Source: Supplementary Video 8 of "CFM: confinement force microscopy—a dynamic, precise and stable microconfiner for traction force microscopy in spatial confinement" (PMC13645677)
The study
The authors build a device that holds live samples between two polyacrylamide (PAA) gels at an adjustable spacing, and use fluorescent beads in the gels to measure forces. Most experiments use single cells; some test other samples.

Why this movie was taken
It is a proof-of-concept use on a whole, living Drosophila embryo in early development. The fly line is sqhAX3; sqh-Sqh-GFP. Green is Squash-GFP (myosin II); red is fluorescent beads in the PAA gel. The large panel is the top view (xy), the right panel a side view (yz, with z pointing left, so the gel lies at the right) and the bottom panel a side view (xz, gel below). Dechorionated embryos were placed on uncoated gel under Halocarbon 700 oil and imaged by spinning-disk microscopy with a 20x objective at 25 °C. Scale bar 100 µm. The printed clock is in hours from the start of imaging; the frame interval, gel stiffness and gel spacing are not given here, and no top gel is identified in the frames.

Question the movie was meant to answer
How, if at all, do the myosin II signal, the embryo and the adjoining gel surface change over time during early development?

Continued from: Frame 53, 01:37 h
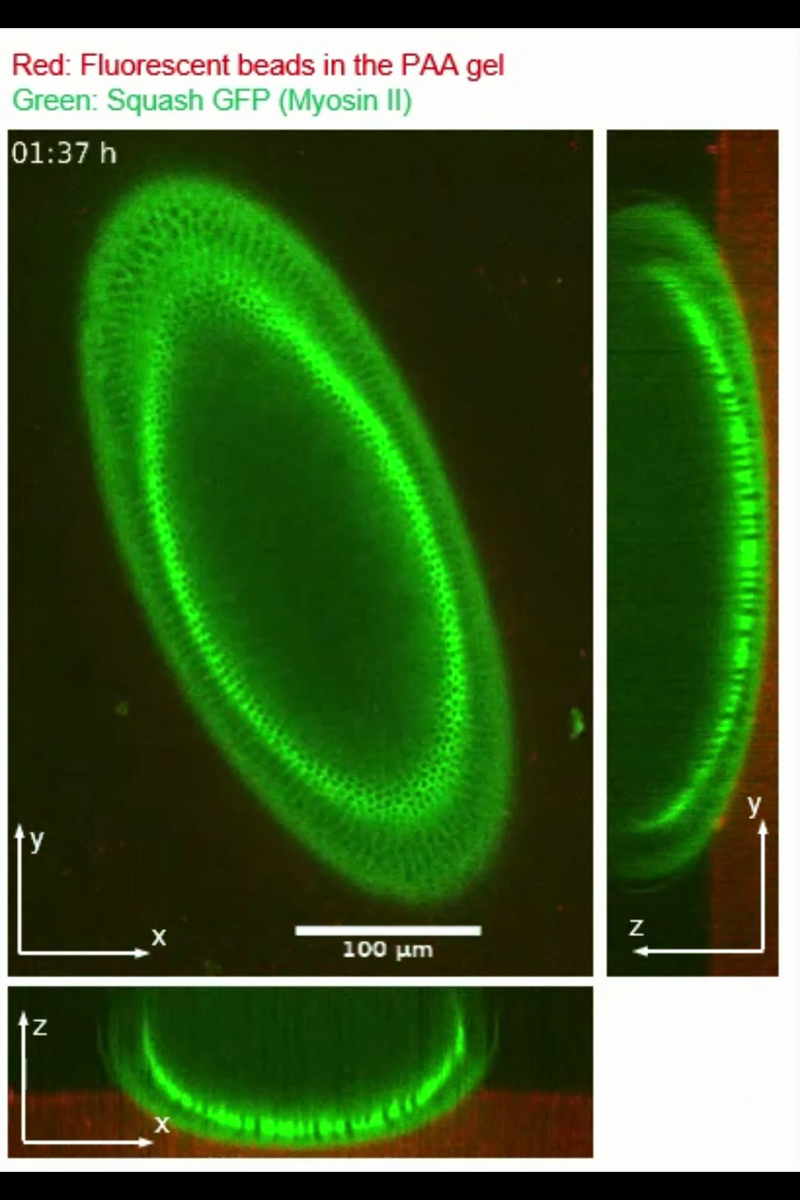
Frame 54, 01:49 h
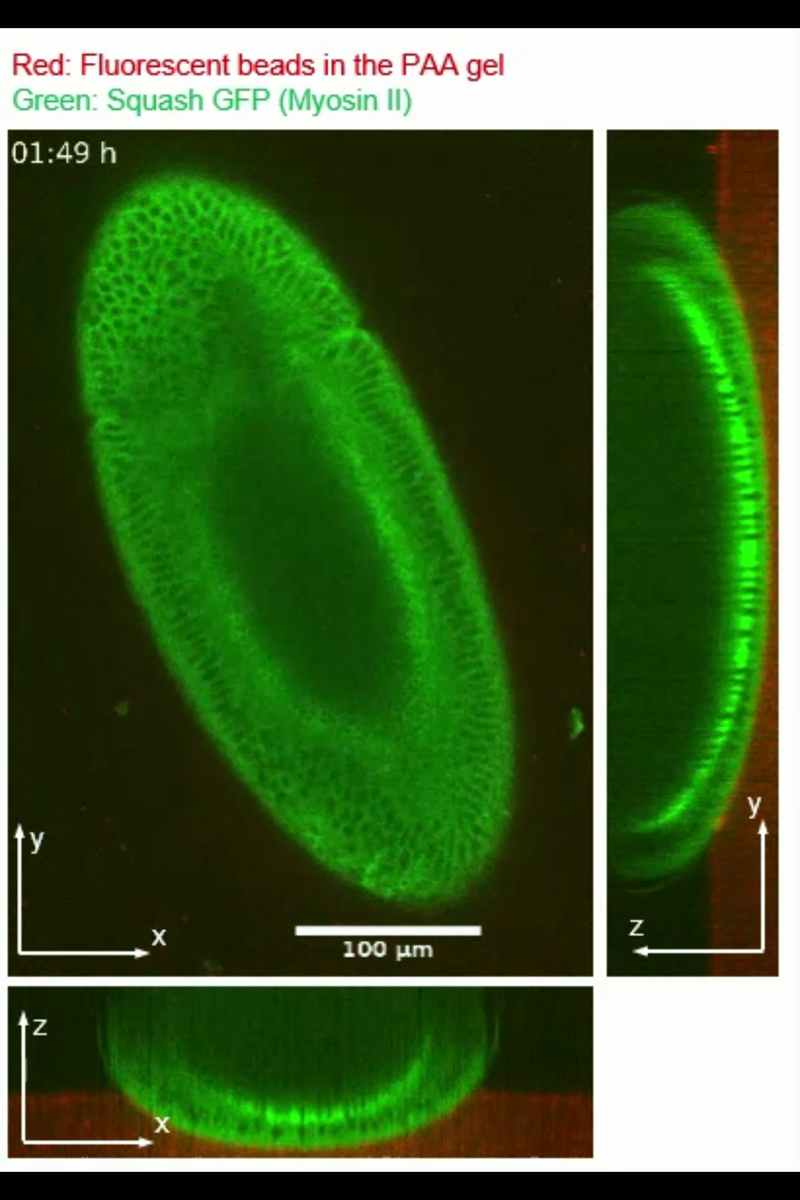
The embryo has passed from cellularisation into gastrulation. Two facing notches now indent the flanks about a quarter of the way from one end, and the epithelium turns inward at each, most clearly on one side. Their paired position fits the cephalic furrow, making the nearer end the head.

The bright, basal Squash-GFP honeycomb has mostly dispersed within 12 minutes, leaving a weaker, broader band further inside. This probably means furrow ingrowth is finishing and its actomyosin rings are closing or disassembling, as in other work. Myosin now outlines cells around the head and lines tall, columnar cells along the flanks, so some has probably moved to lateral and apical cortex. Near the tail, small irregular patches of Squash-GFP have also gathered at the surface of one flank, with hardly any indentation yet, as expected where cells begin to constrict apically.

Basal myosin persists on the opposite flank, also in xz. In other work it is high dorsally and low ventrally at this stage [PMC5843464], and it is lost faster from invaginating mesoderm than from ectoderm [PMC6276876]. The flank with the patches is therefore probably nearer ventral, although a tilted section could contribute. The yz section looks unchanged and probably lags.

The xz gel hollow barely changes: the fold draws tissue inward, probably beneath the vitelline membrane, without a visible push there.

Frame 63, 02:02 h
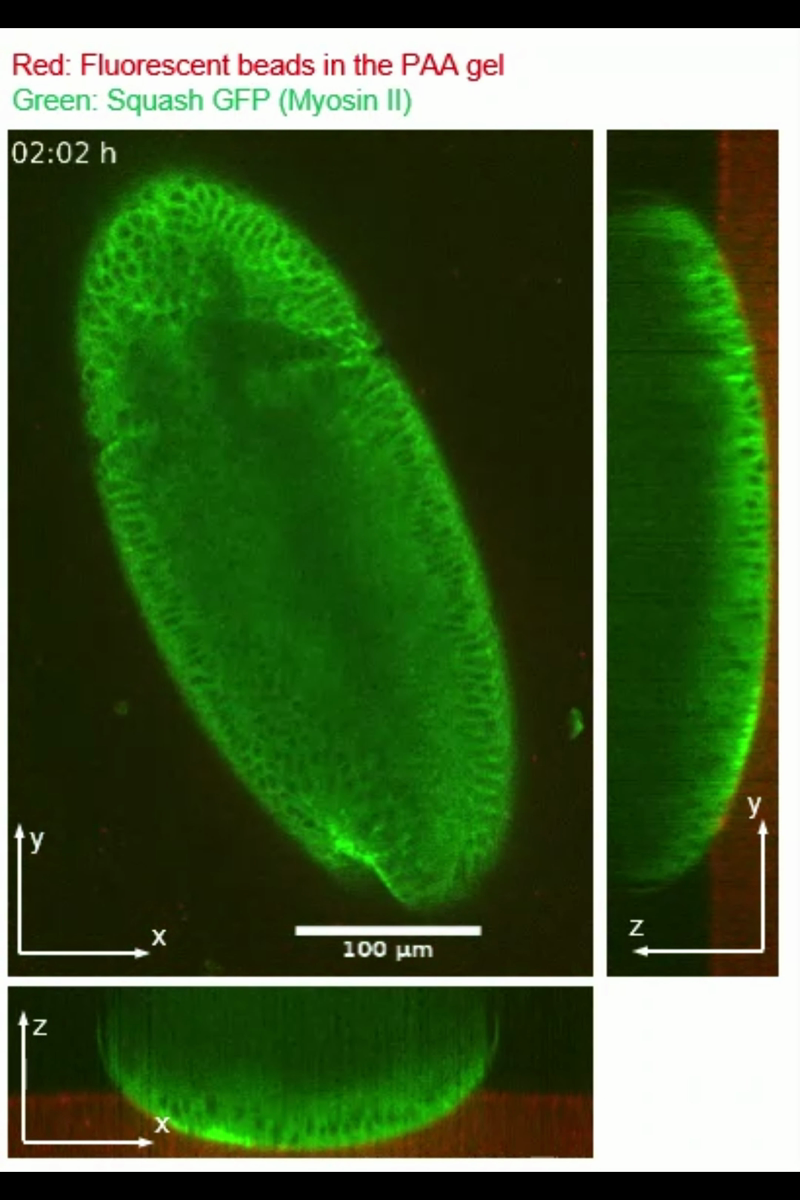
The embryo is advancing through gastrulation, and apical myosin has strengthened along one side. Near the tail, the patches at the surface of one flank have become a dense line of Squash-GFP, and that flank has buckled inward. Each side section also shows a dense patch on the still-smooth gel-facing surface, displaced toward that same flank: one at mid-length in xz, one nearer the tail in yz. The three sites lie roughly along one line running lengthwise, and they fall on the side that lost basal myosin first. Together this favours mesoderm cells constricting along a future ventral furrow. The posterior midgut primordium, which also constricts apically, could explain the tail site alone, but it normally lies at the dorsal posterior and should not reach mid-length so soon.

The cephalic furrow has deepened, most clearly on one side, where myosin-outlined cells line a cleft. The basal honeycomb has gone from all three views, consistent with completed cellularisation. Head cells look larger and rounder, perhaps entering mitosis, but I see no divisions.

The gel hollow barely changes: these contractions reshape the epithelium without visible net push or pull on the gel.

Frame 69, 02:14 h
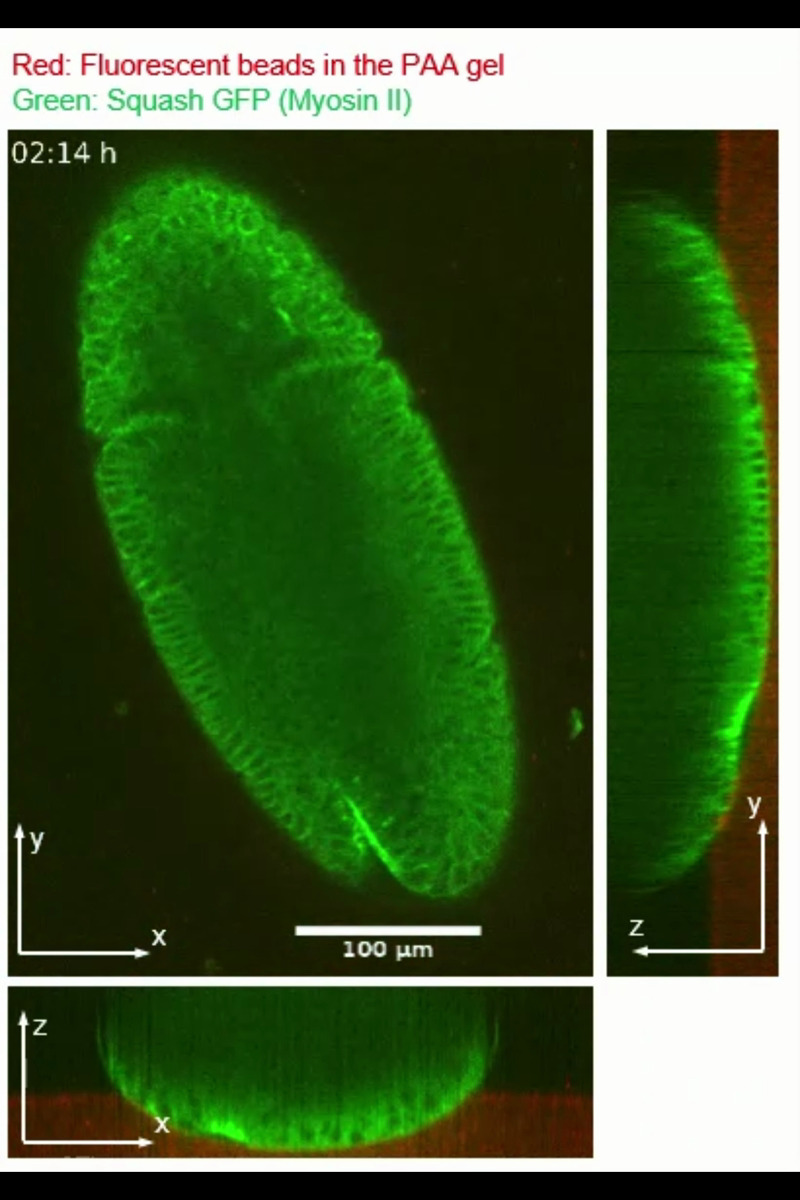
The embryo is deepening several gastrulation folds at once. Near the tail, the buckled flank has become a cleft some 50 µm long in this cut, lined by a sharp band of Squash-GFP. It runs nearly parallel to the long axis, so its length partly reflects a groove sliced lengthwise and is not a depth. Both side sections now show a myosin-rich dip in the gel-facing surface, just where the dense patches lay at 02:02 h. A groove along one line from mid-length to tail favours the ventral furrow, with invaginating posterior midgut still possible at the tail end.

The cephalic furrow now turns inward clearly on both flanks, making its identity firmer. New notches also indent the trunk, most clearly on the flank opposite the cleft; if that side is dorsal, they could be the dorsal transverse folds, or local buckling. Head cells have become more irregular in size and outline, consistent with mitotic domains, though I resolve no divisions.

At the dips, the myosin-lined surface draws back some 4-7 µm, but the bead-filled gel keeps its smooth curve to within about 3 µm. A dark gap of about 3-5 µm opens between them, most clearly in yz. This is probably perivitelline space beneath the vitelline membrane, so the folding tissue moves away from its support without pulling the gel along.

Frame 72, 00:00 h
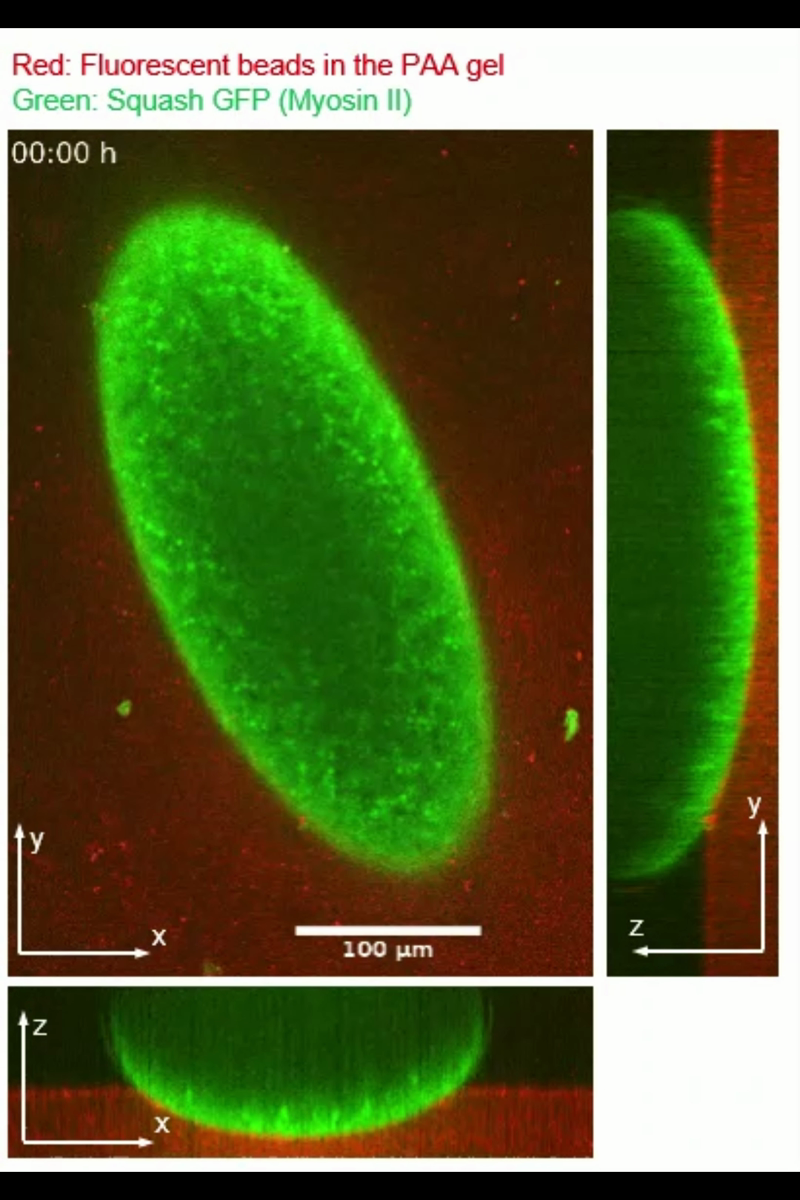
The embryo has not reversed gastrulation. The clock has returned to 00:00 h, so the movie has restarted on the early stage, with its continuous peripheral myosin layer and inner puncta, and no folds. This allows a direct start-to-end comparison: over 02:14 h, cortical Squash-GFP was redistributed from a nearly uniform layer to the outlines of columnar cells, the cephalic furrow and the tail cleft.

The regular gaps and bright, indented patch in my first yz section match the 02:14 h section, so they were probably the gastrulating embryo shown out of sequence.

The early embryo is smaller in section and sits several micrometres higher in both side views. The undeformed gel surface also shifts slightly, so part of the sinking I described was probably drift, leaving perhaps 3-4 µm of true added indentation. Most of this came early, which favours settling or swelling over folding forces. Myosin and bead signals are both dimmer by the end, probably from bleaching, so overall dimming need not mean myosin loss.

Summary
The early fly embryo builds an epithelium from a shared cytoplasm, then folds it, using myosin II at successive sites. At 00:00 h, Squash-GFP forms a nearly continuous peripheral layer around the probably yolk-rich interior. From 00:12 h, myosin-poor compartments, probably nuclei with their cytoplasm, line the surface. Their spacing tightens from about 13 µm (00:12 h) to 10 µm (00:36 h) and 7-8 µm (00:48 h), fitting two synchronous divisions and cycles 12, 13 and 14, though I saw no nucleus divide. The array then stays stable at about 7 µm, fitting cycle 14. From 01:25 to 01:37 h, myosin forms a honeycomb that moves inward, leaving faintly walled columns behind it, as expected of furrow tips during cellularisation. By 01:49 h that basal network is dispersing, cells are outlined and paired notches mark the probable cephalic furrow. At 02:02 h, apical myosin lies along a lengthwise line on one side, at the tail and on the gel-facing surface, and by 02:14 h the tissue dips there: probably the ventral furrow, with posterior midgut possible at the tail. Throughout, the embryo rests in a smooth gel hollow that changes little. The final 00:00 h frame is a restart, not a reversal.

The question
The movie answers this partly. It clearly shows myosin reorganising from a peripheral layer (00:00 h) to a honeycomb (01:25 h), then to cell outlines and folds (01:49-02:14 h). The gel is already indented by about 26 µm at the start, and the embryo sinks 3-4 µm further relative to the free gel surface, mostly by 00:12 h and before folding; settling or swelling could explain this. A later drift of about 3 µm moves gel and embryo together. Cellularisation and folding bring no obvious further change in the hollow, and at 02:14 h the folding tissue leaves the gel surface rather than pulling it. Small or tangential forces remain possible: bead displacements are not mapped, beads dim, the yz panel often lags (its first section belongs to 02:14 h), and no force-free reference is shown. Myosin signal alone does not measure tension.

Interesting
1. The embryo keeps near-normal time on the gel: about an hour separates the fine array (00:48 h) from the first folds (01:49 h), close to normal cycle 14. This suggests contact does not stall development; moderately sure. Compare stage timing and hatching across gel stiffnesses and spacings.

2. Basal myosin is lost first on the side where apical myosin then gathers along a lengthwise line. In other work basal myosin is low ventrally and high dorsally [PMC5843464], so this probably reflects dorsoventral patterning; moderately sure, because a tilted section could mimic the asymmetry. The groove still looks shallow 25 minutes after the cephalic furrow appears, which could mean contact slows it or that its depth is not resolved. Image with a Twist or Snail marker and a membrane label, reslicing along the embryo's axes.

3. At 02:14 h the tissue draws back 4-7 µm from the gel-facing surface and a dark gap of about 3-5 µm opens, while the gel keeps its curve. The vitelline membrane and perivitelline fluid may shield the gel from folding forces; the gap is visible, but its contents and the shielding are untested. Label the membrane and fluid, track beads in 3D, and compare with myosin inhibition or devitellinised embryos.

